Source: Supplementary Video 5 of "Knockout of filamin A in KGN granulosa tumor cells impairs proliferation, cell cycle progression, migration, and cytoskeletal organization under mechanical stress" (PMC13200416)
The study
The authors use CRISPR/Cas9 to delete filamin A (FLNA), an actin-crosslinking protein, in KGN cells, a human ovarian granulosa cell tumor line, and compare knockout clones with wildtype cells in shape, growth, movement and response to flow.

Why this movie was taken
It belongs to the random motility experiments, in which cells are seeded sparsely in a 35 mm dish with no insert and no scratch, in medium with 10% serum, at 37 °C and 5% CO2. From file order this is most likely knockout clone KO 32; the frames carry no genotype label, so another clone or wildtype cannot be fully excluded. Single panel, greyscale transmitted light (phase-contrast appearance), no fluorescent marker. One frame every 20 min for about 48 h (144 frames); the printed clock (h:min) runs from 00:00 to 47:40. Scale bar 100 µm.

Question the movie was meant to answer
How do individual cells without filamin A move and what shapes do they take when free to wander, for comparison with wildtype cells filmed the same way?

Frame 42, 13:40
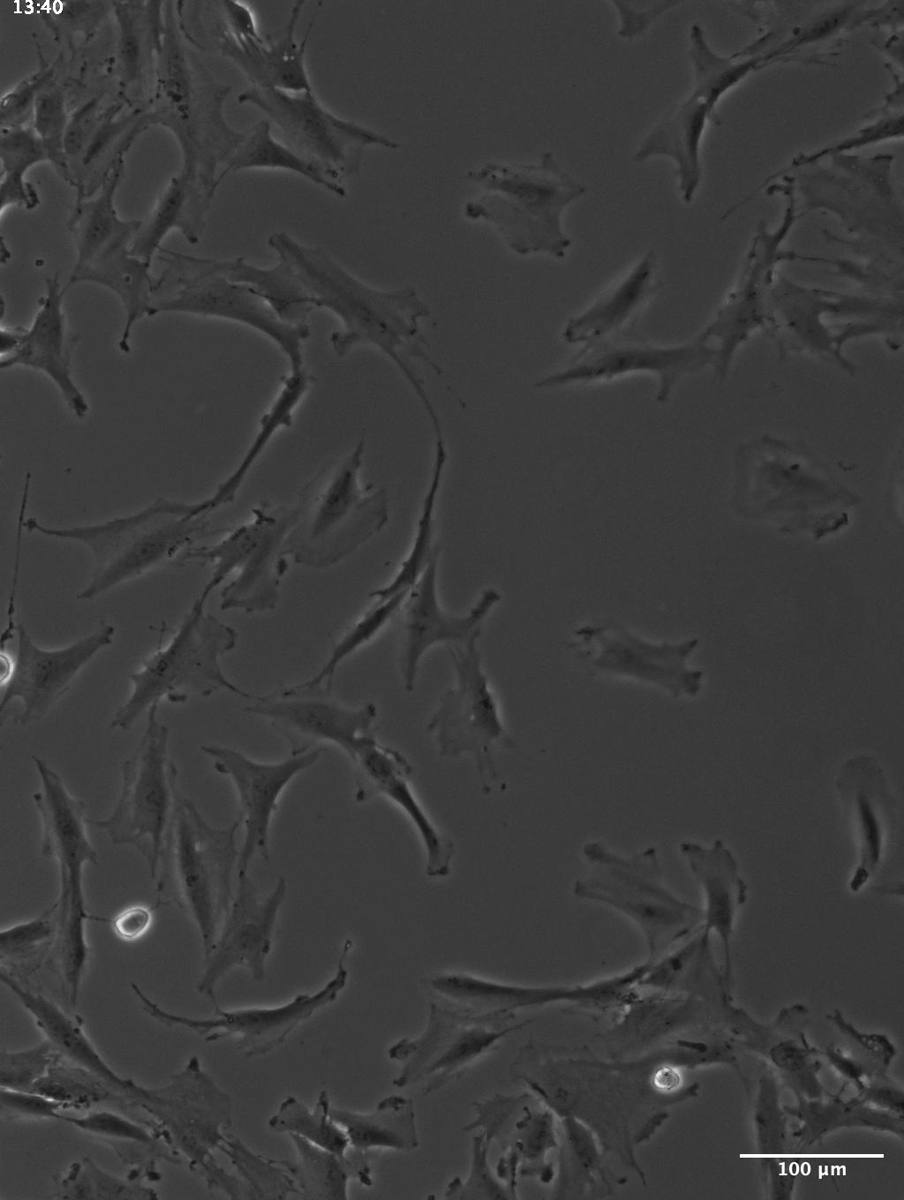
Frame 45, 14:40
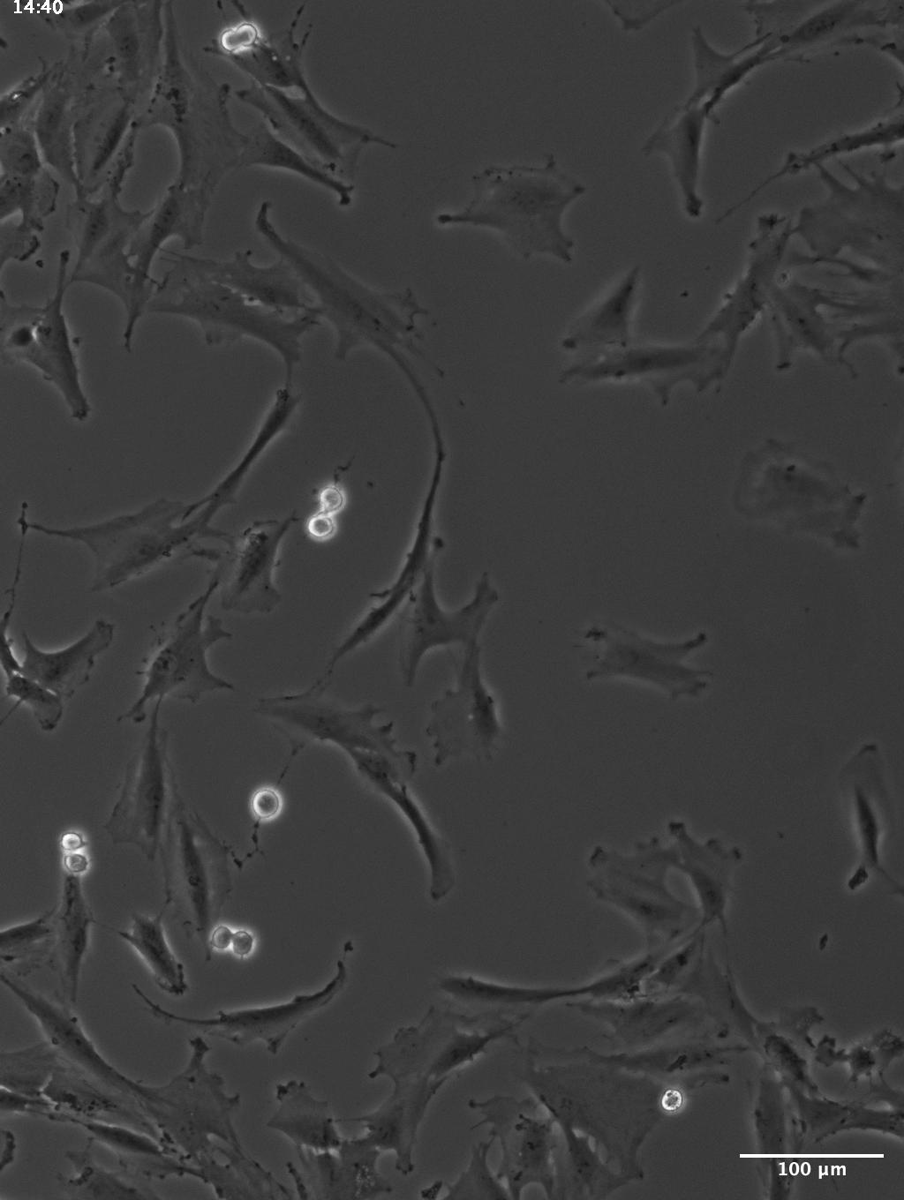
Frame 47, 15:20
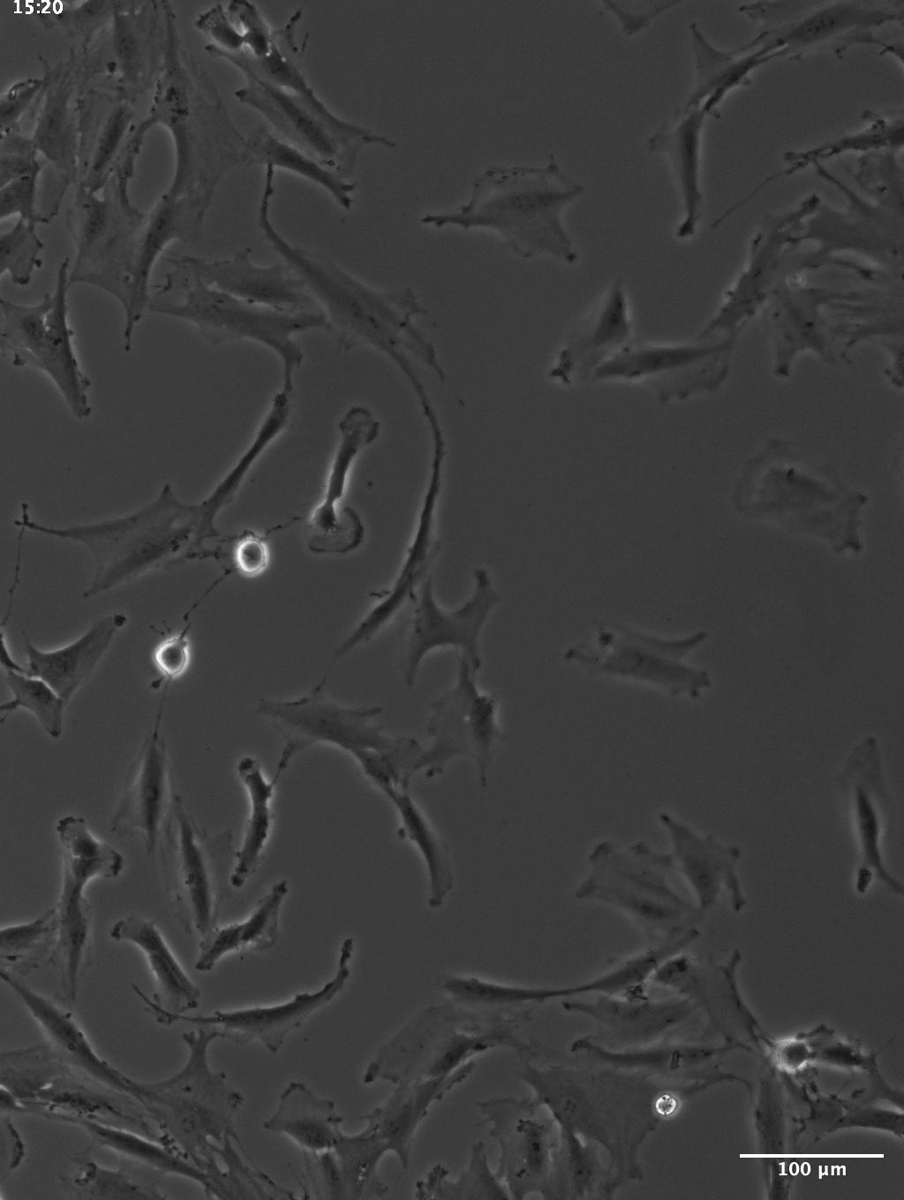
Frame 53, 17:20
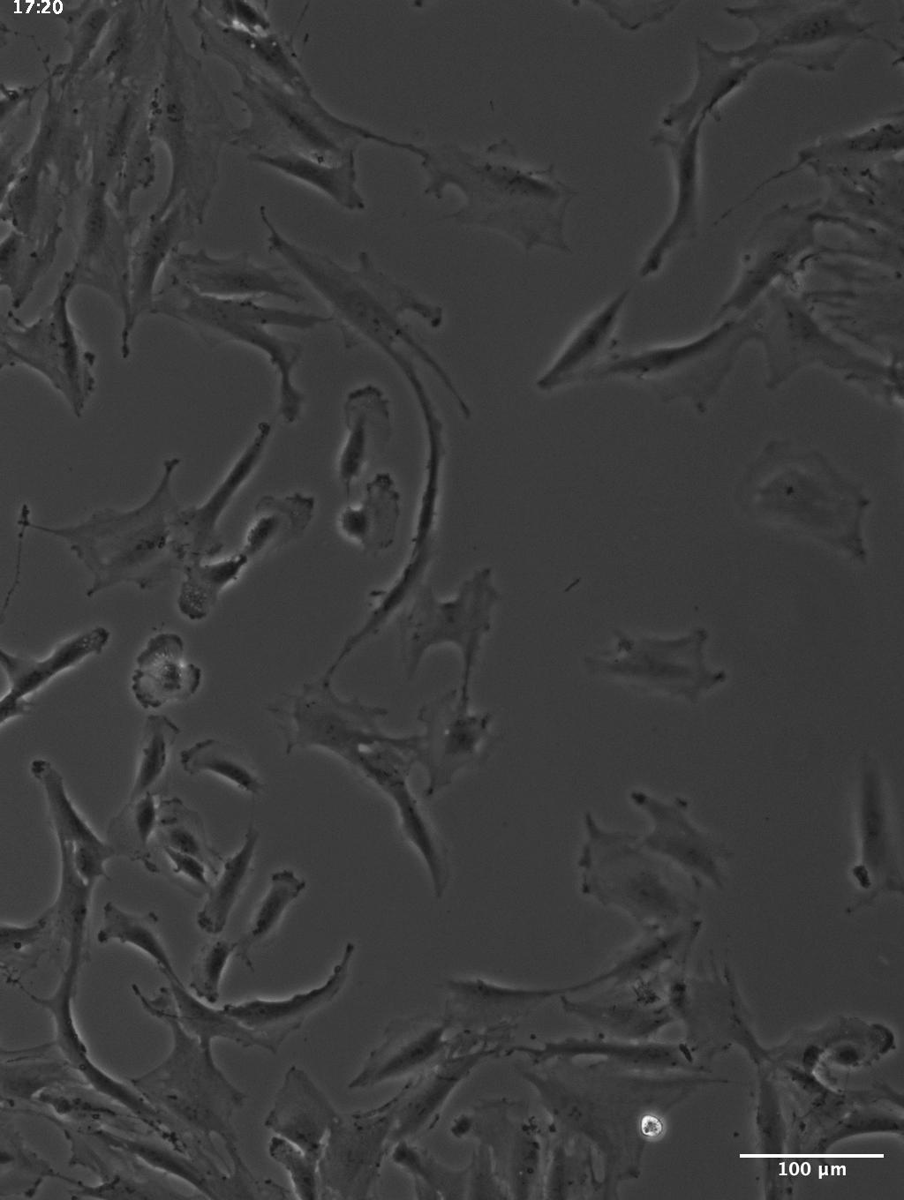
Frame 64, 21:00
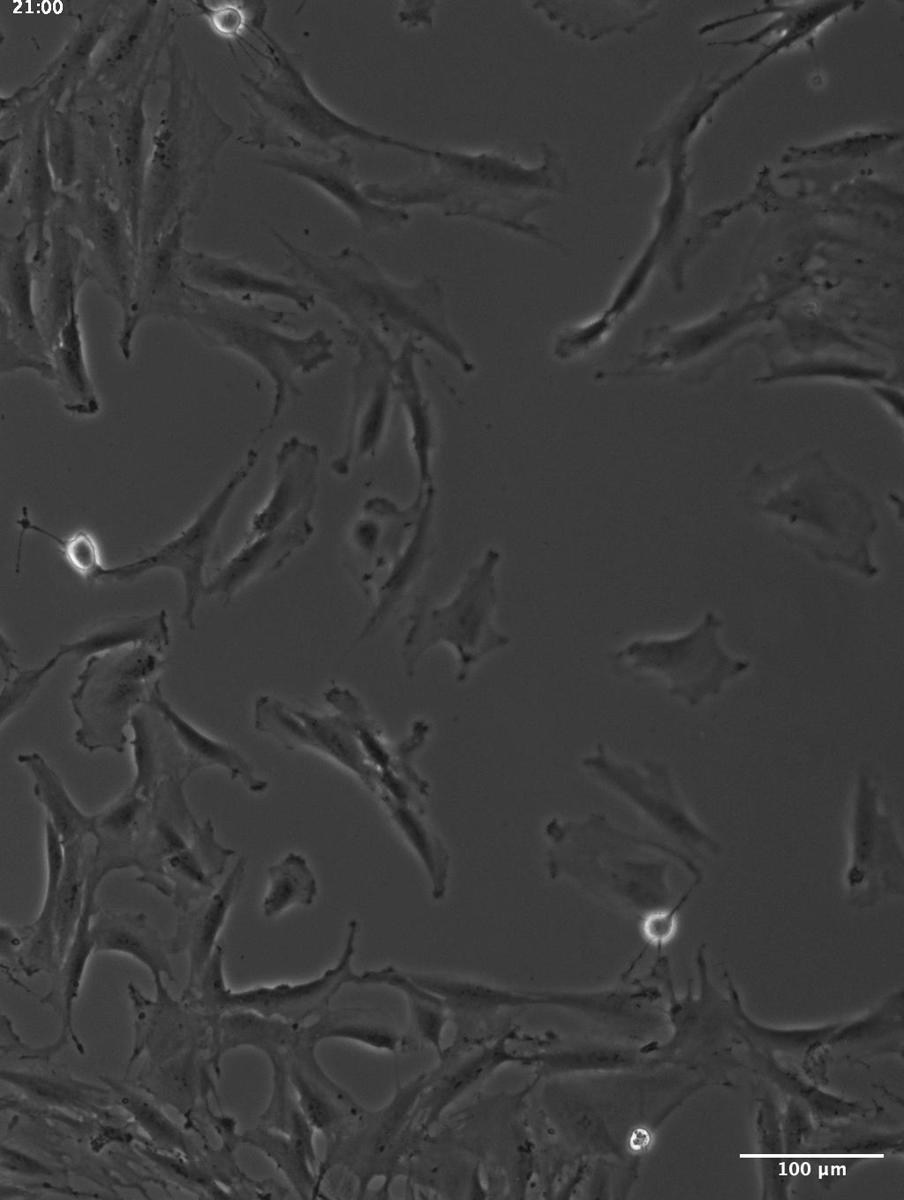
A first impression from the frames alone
A neighboring cell appears to take over the adhesion thread left by a cell entering mitosis. Seen: at frame 33 the spindle's long tail runs down to the curved cell. The spindle then rounds up, and its thread breaks from the body. At frame 37 a beaded dark line remains at the tip of the curved cell, and from frame 41 to beyond frame 58 a thicker, beaded process of that cell occupies the same curved path. Known: retraction fibers preserve adhesion sites and guide a cell's own daughters; migrating cells can also follow fibers or tracks left by others. Inference: here the track seems to be inherited by a non-daughter, so division could hand a ready path to a neighbor and help build the network.

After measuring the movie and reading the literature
A cell grows along a dividing neighbour's leftover thread
In one event in one movie, a tumour cell rounding up to divide left behind a snapped, beaded strand, and a neighbour that was already touching the strand extended over it during the next few hours.

What cannot be shown comes first: this is one event, unlabelled, at 20-min intervals. Tests of cell identity, adhesion and chance direction were not possible or not run. The event itself is real.

Cells about to divide round up and stay tied to the dish by retraction fibres, which usually guide their own daughters back (PMC7614879). Here a spindle-shaped knockout cell has a long tail, visible from frame 12. By frame 33 its end lay beside the upper edge of a curved neighbour, separate from that neighbour's tip. At frame 35 the spindle rounded; the tail straightened, beaded and snapped, shrinking from 143 to 61 µm by frame 37. The daughters spread elsewhere. The remnant's upper end stayed put. The neighbour's tip, creeping up at about 30°, turned to about 65°, near the remnant's 54°, and its process thickened over the remnant by frames 46-58. The field is steady and no frames repeat.

Some measurements cut against a clean reading. Rounding pulled the strand a median 17 µm off its original curve, so simple inheritance of adhesion sites along that path is not supported. The process matches the frame-35 taut strand within 0.7-2.5 µm but lies 3.5-5.4 µm from the remnant and 5.9-8.8 µm from the frame-36 strand. Darkness on the exact remnant line fell. Past the remnant's end the tip left the strand's line. Tip tracking partly merges the cell with the remnant. The neighbour was also already moving that way, so coincidence is a serious rival (about 30%).

Elsewhere, no second clear takeover of a mitotic strand appeared in 42 other knockout windows. In the KO 33 clone a different cell grew along a tail abandoned by a migrating cell, which was mostly gone by frame 54; another touched a fragment and withdrew; a branched mitotic strand stood unused. So 2 of 3 closely followed contacts led to growth along the strand, in a sample picked by eye. Wildtype could not serve as a test, since lasting strands were hardly seen; no filamin effect is claimed.

The source paper uses these movies for speed (Fig. 5F) and a remark on lamellipodia; the text read does not discuss strands. Cells following and swallowing membrane tracks left by other cells is established (PMC10431708). What is left as new is only the source: a severed mitotic tail, used once by a like neighbour.

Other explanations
1. Coincidence: the neighbour was extending that way anyway (about 30%). For: tip advancing from frame 26, a similar curved process on its left side, imperfect overlap, and departure from the strand's line past its end. Against: the turn at the time of the snap and the overlap of the process with the remnant's band.
2. The remnant was passively pulled in or absorbed and the edge followed (about 12% as sole cause; may coexist). For: the lower part shortened and merged in frames 36-39; the KO 33 strand was mostly gone after contact. Against: the upper bead stayed fixed.
3. The strand was the neighbour's own process (about 3%). Against: it joins the mitotic cell from frame 12 and ends separately from the neighbour's tip.
4. Drift, focus or spliced frames: excluded.

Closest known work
PMC10431708 (opened by passages; Sci Adv 2023), nearest: migrating fibroblasts leave membranous tubular tracks from retraction fibres; cancer cells adhere to, migrate along and take up these tracks. Same: a cell uses another cell's leftover, beaded strand. Differs, and all that is left as new: the strand comes from mitotic rounding and the user is a like cell already touching it (n = 1). No mitotic source appeared in the passages read.
PMC7614879 (opened by passages; Curr Biol 2023): daughters respread along retraction fibres; Ras-V12 severs them and daughters leave the mother's footprint. Nothing found there on neighbours using severed fibres.
PMC8257581 (abstract only): migration guided by long-lived spatial memory of self-induced changes; own path.
PMC3808352 (abstract only): filamin-A-null neutrophils have a uropod retraction defect; only a lead for why KO cells leave strands.

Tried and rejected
Surveyed 21 bright-rounding windows per movie from automatic detections (87 main, 67 WT, 77 KO 33), 9 time points each. Several WT detections were debris or dead cells, so no rates are claimed. By eye, KO mitoses often keep beaded tails mostly reclaimed by daughters and WT roundings rarely leave lasting strands; an impression, not a count. No second clear takeover of a mitotic strand was found. One post-break re-use first taken as similar was by a daughter or its tail (main frames 32-38), so not a neighbour takeover. Tip tracking at frames 38-39 jumps and was not used. Darkness on the frame-37 line did not show thickening (see observation details). Mechanism by inherited adhesion sites along the old path was rejected in its simple form.

